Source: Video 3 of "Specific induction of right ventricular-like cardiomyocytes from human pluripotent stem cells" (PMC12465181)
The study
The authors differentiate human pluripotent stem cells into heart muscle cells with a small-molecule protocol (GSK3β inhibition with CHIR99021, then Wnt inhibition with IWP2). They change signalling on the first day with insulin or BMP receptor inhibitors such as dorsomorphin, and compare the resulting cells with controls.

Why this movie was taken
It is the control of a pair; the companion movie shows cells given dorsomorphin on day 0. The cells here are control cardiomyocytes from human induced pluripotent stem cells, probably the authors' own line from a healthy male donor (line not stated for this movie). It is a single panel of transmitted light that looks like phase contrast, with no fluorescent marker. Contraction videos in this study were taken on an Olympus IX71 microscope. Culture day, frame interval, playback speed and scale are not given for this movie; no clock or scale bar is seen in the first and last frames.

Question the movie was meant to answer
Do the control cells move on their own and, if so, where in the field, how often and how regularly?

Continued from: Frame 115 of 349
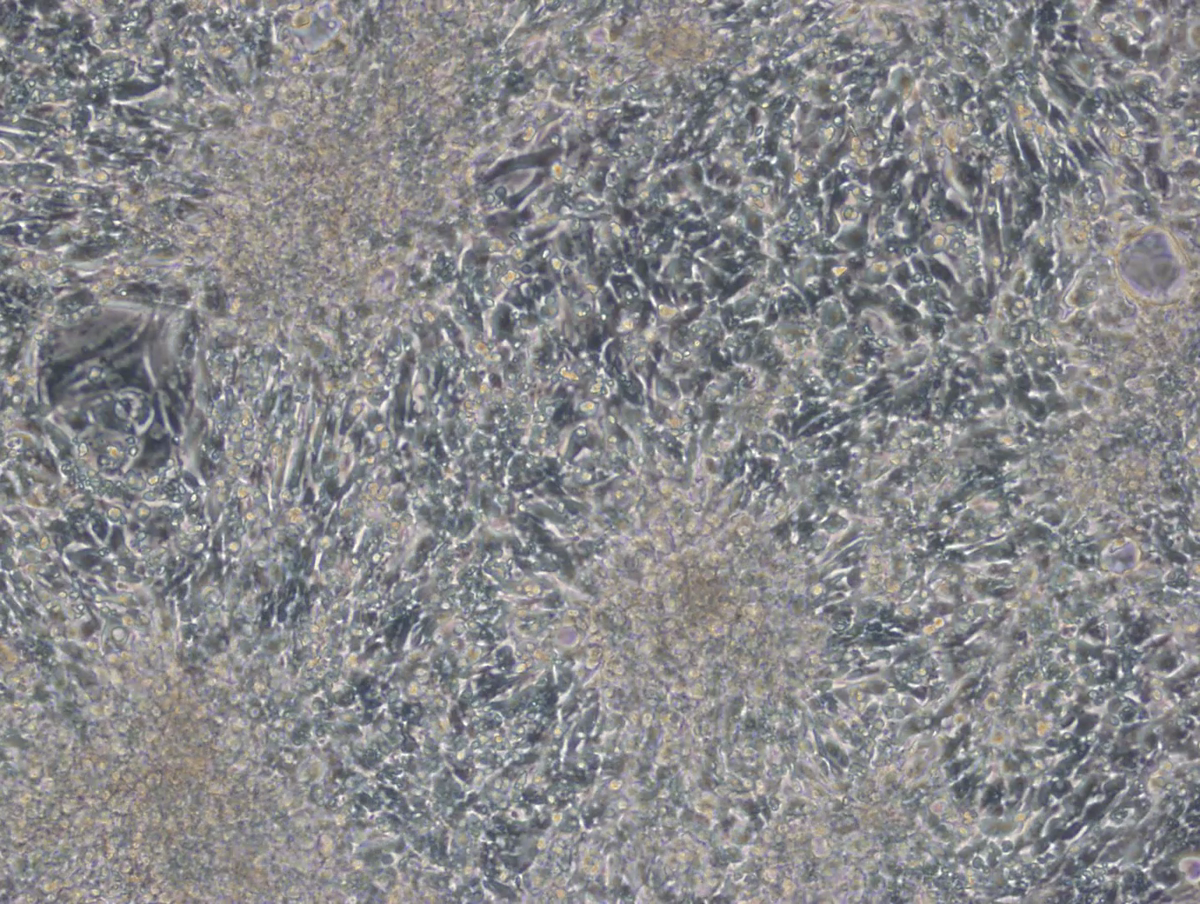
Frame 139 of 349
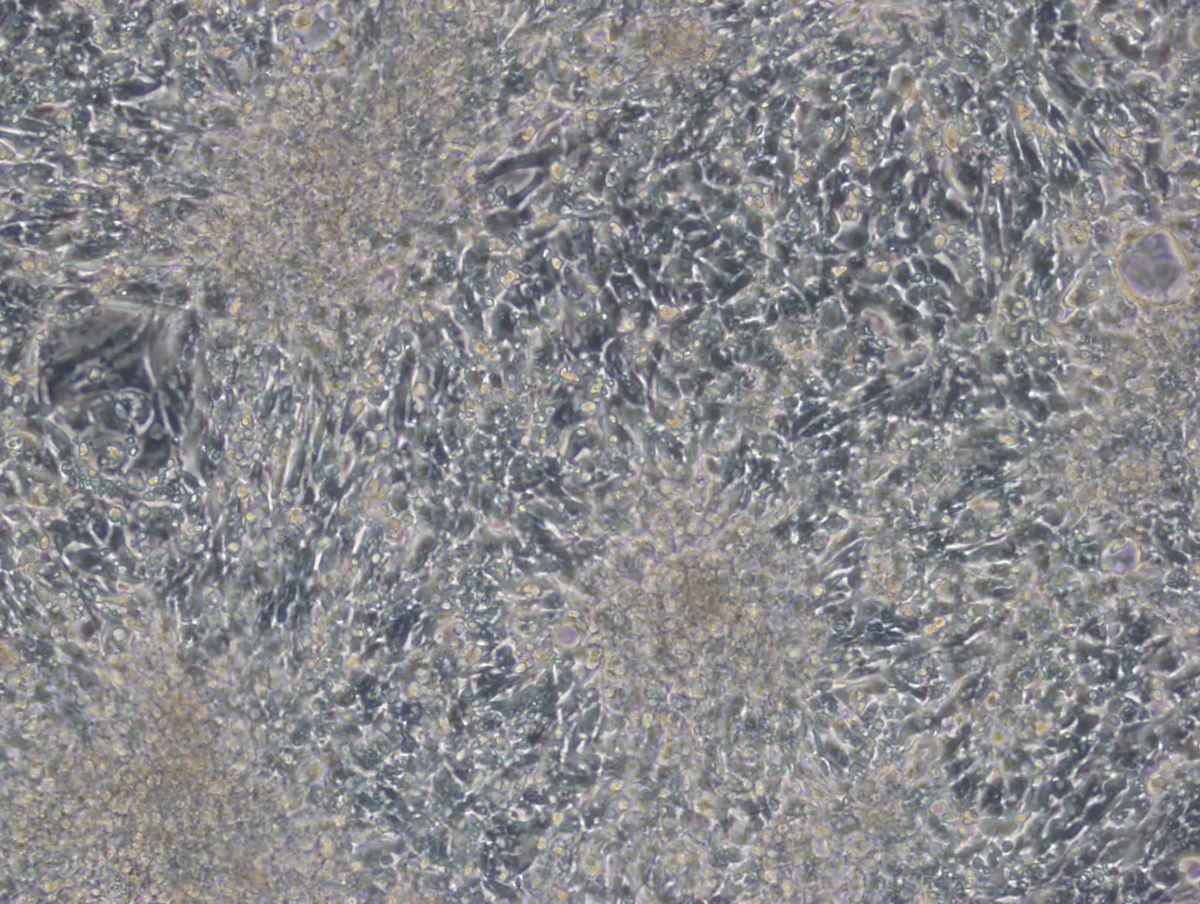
The sheet passes through the late stage of one beat, rests, and begins the next. At frame 117 the upper-left mound draws in and the sparse patch is fully stretched, although the tracts have nearly returned. By frame 123 most tension is gone, and from frame 130 the layer is still. At frame 136 movement starts again: the tracts and the edge of the lower-left mound have covered roughly a third to two-fifths of their usual excursion, while the patch has hardly moved.

That partial contraction is informative. Distant regions have each covered a similar fraction of their path, so shortening begins almost together across the field, as in a well-coupled sheet, with no wave slow enough to see at this image rate. The small amplitude probably reflects the moment caught rather than a feeble beat. The onset again falls about 26 frames after the last, which supports a regular spontaneous rhythm.

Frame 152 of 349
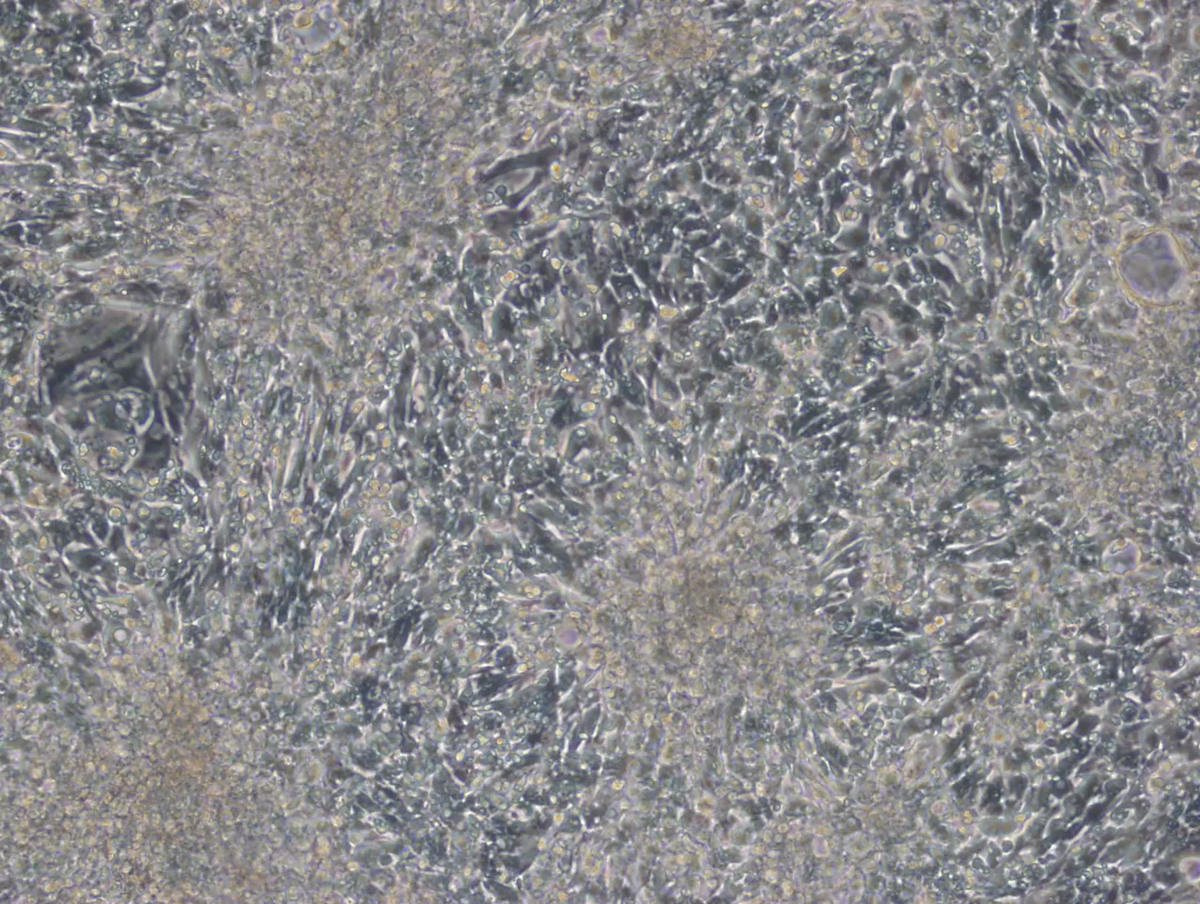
The beat that was starting at frame 139 runs its course. At frame 142 the sparse patch is fully drawn toward the upper-left mound, while the tract at the lower-left mound has already passed its outward peak, which fell between images. By frame 149 the mound-edge cells have swung inward past their resting position and the patch has released about half its stretch, and the sheet is still relaxing at frame 152.

The order repeats earlier beats: the tracts shorten first, then the mounds hold tension and pull their surroundings in. The inward swing of the lower-left mound's edge suggests that this mound also contains contracting muscle, stretched first by the adjoining tract and shortening later itself. Elastic recoil alone could carry cells back to rest but would be less likely to carry them past it for so long. Calcium removal would then let the slower regions relax. The two-step appearance makes this beat look weak, but its sequence is ordinary.

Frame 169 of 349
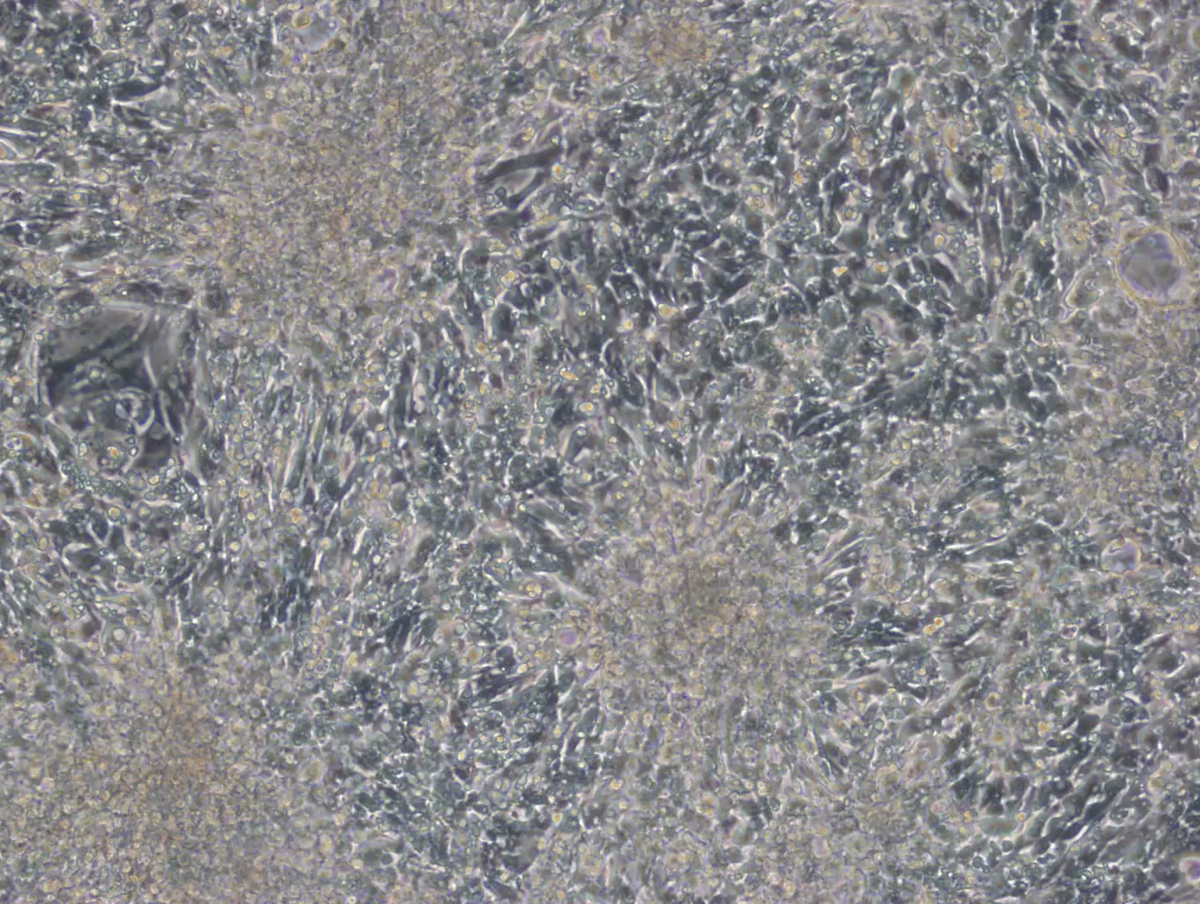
The sheet is at rest from about frame 155 to 167 and then contracts across the field at frame 168. The edge of the lower-left mound moves outward, the tract beyond the upper-left mound shortens, and the flattened cells of the sparse patch are pulled toward that mound by about a sixth of a cell width. The upper-left mound is already drawing inward, so this image caught the beat slightly later in its course than some earlier ones.

The gap from the onset at 136 looks longer, about 32 frames against the usual 25 to 26. A pacemaker that slowed once could do this. More simply, the picture renews about every six frames, so a steady beat close to every 27 frames would appear as mostly 25- or 26-frame gaps with an occasional longer one. The previous beat was caught just starting and this one near its peak, which favours the second explanation.

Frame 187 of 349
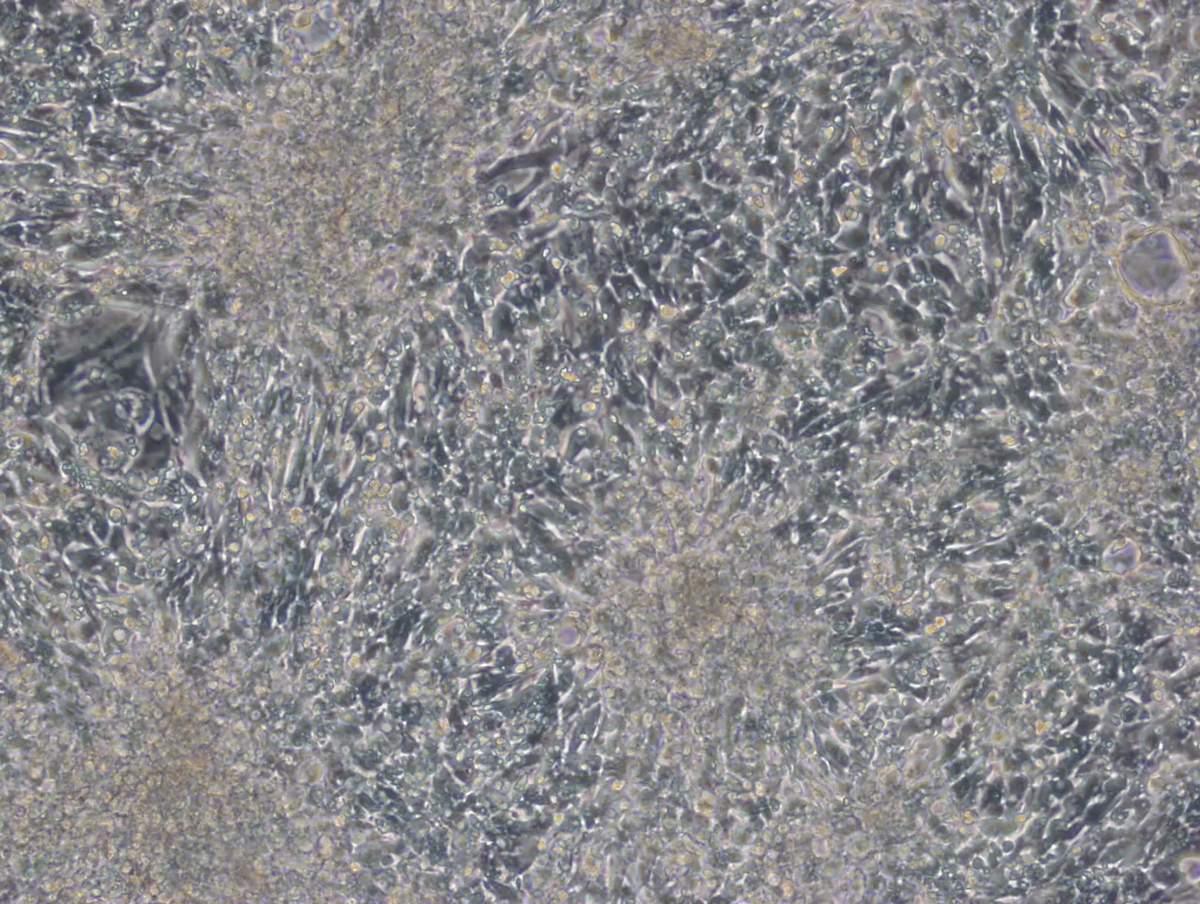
The sheet passes from contraction to rest. At frame 174 the tracts have recoiled and the cells at the edge of the lower-left mound have swung inward past rest, while the upper-left mound still pulls on the sparse patch. By frame 181 the patch is released and the tissue is practically still, and it remains so to frame 187.

This is relaxation followed by the diastolic pause, in the same order as before: the tracts let go first and the tissue around the upper-left mound last. Longer force in the mounds could come from their greater thickness, from cells whose action potentials and calcium transients last longer, or from weaker opposing tension once the tracts relax. The resting positions match those before the beat apart from a slow uniform slide of the whole view, so the layer is firmly attached and elastic, and each twitch leaves no visible lasting rearrangement.

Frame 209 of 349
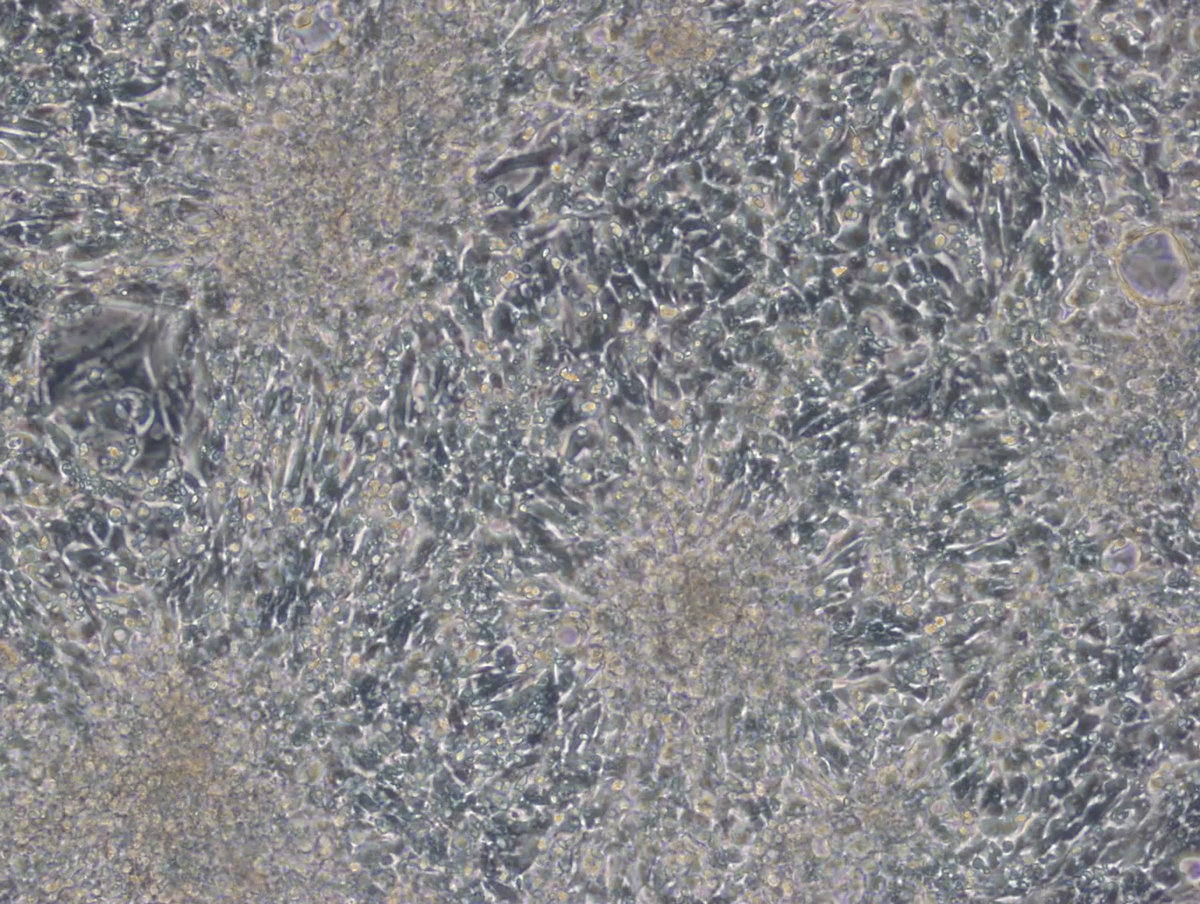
The sheet makes another full contraction at frame 194, after resting until frame 193. The edge of the lower-left mound moves outward by about a sixth of a cell width, the tracts shift with it, and the sparse patch is pulled toward the upper-left mound. At frame 200 the tracts have returned, the upper-left and central mounds draw inward, and the patch is at full stretch. By frame 206 the tissue has let go and is nearly still to frame 209.

The beat comes 26 frames after the last and repeats the pattern of the one near frame 59 almost exactly. Such a close match means that the same cells shorten in the same order each time, as expected if excitation reaches them by the same route and the attachments do not change. A single dominant pacemaker would do this most simply. The patch's taut shape is the stretched, contracted state, and its slacker shape is rest.

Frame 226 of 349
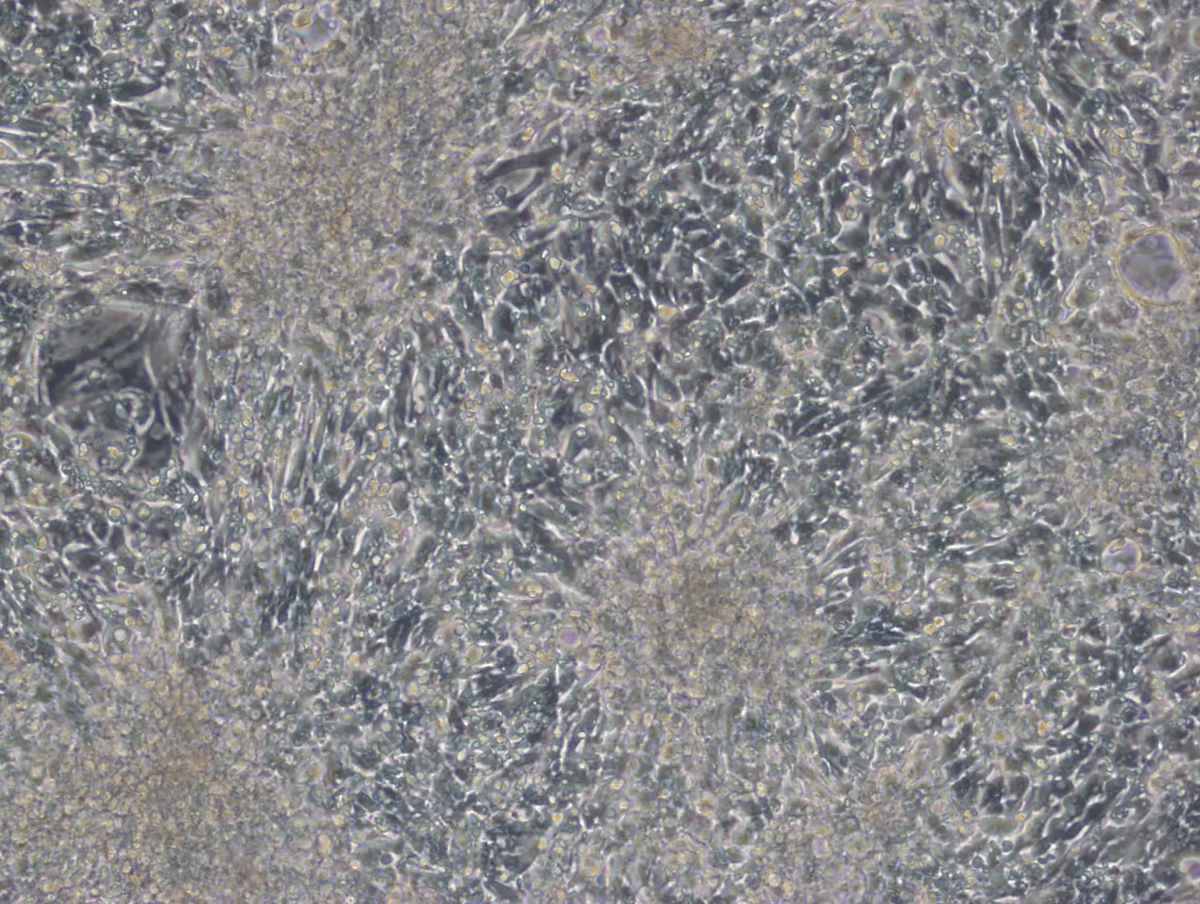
The sheet rests and then contracts at frame 219, 25 frames after the previous beat. The tracts and the upper edge of the lower-left mound reach nearly a fifth of a cell width of displacement, among the largest seen, and movement is measurable over most of the field. By frame 226 these regions are back near rest, while the upper-left mound has drawn inward and the flattened cells of the sparse patch are at full stretch, with their corner nearer that mound.

The late sharpening of the patch corner is therefore the second stage of a beat that began across the sheet seven frames earlier. The patch probably responds passively: it is stretched when the mound beside it shortens, and its own outline shows no sign of drawing together. Regular, stereotyped beats without any stimulus visible in the movie fit spontaneous pacemaking in the control cells. The tissue is not yet relaxed at frame 226.

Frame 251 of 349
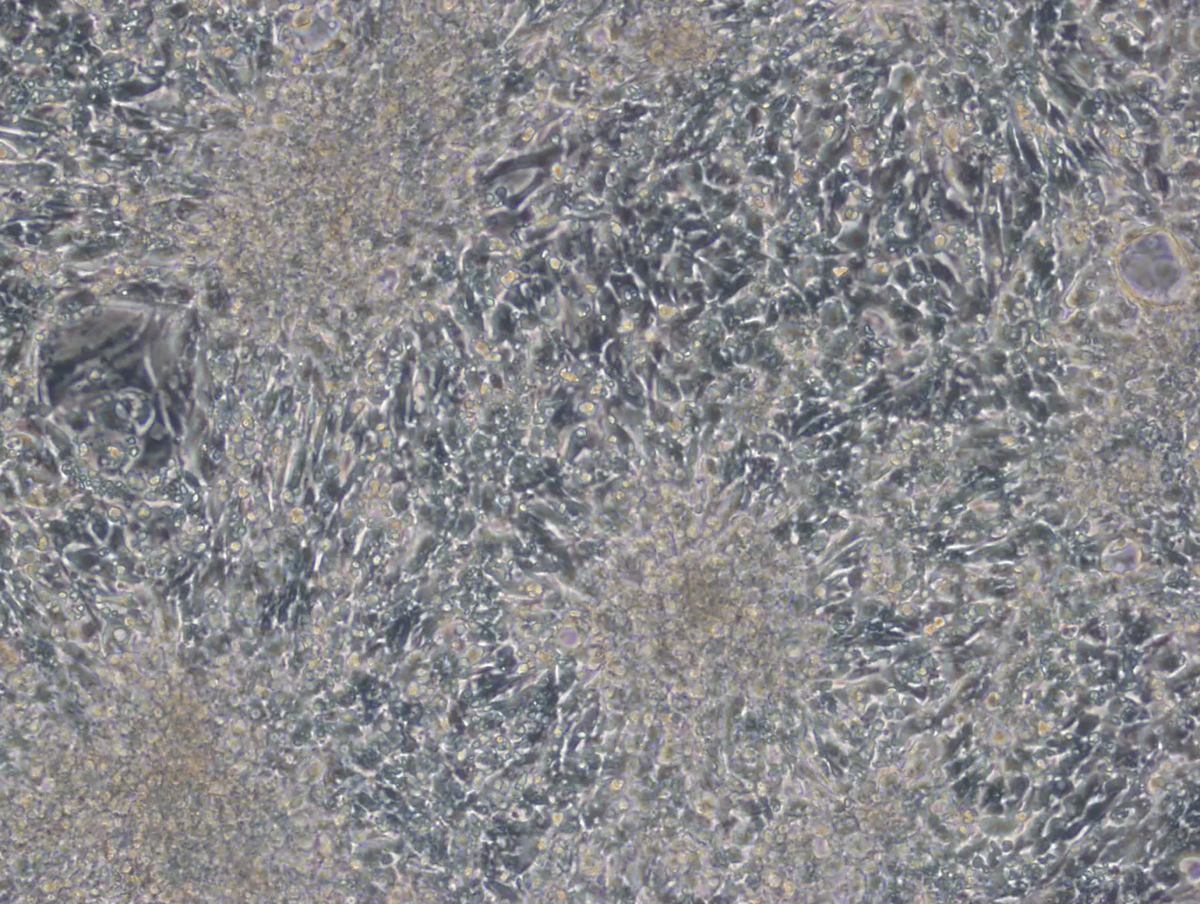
The sheet relaxes by about frame 232, rests through frame 244, and starts a new contraction at frame 245. At 245 the tracts and the edge of the lower-left mound have reached a little over half of their usual excursion and the sparse patch only about a quarter, so the beat is caught on its way up. At frame 251 the patch is fully stretched toward the upper-left mound, while the lower-left edge is already returning.

As near frame 136, separate regions have covered a similar fraction of their path at the same instant, so the contraction starts almost together over the field. That fits cells coupled electrically by gap junctions; mechanical pulling alone would probably move the nearest tissue most and distant tissue least. The peak of the first stage falls between two images, which makes this beat look smaller than its neighbours. The onset is 26 frames after the last, so the rhythm continues.

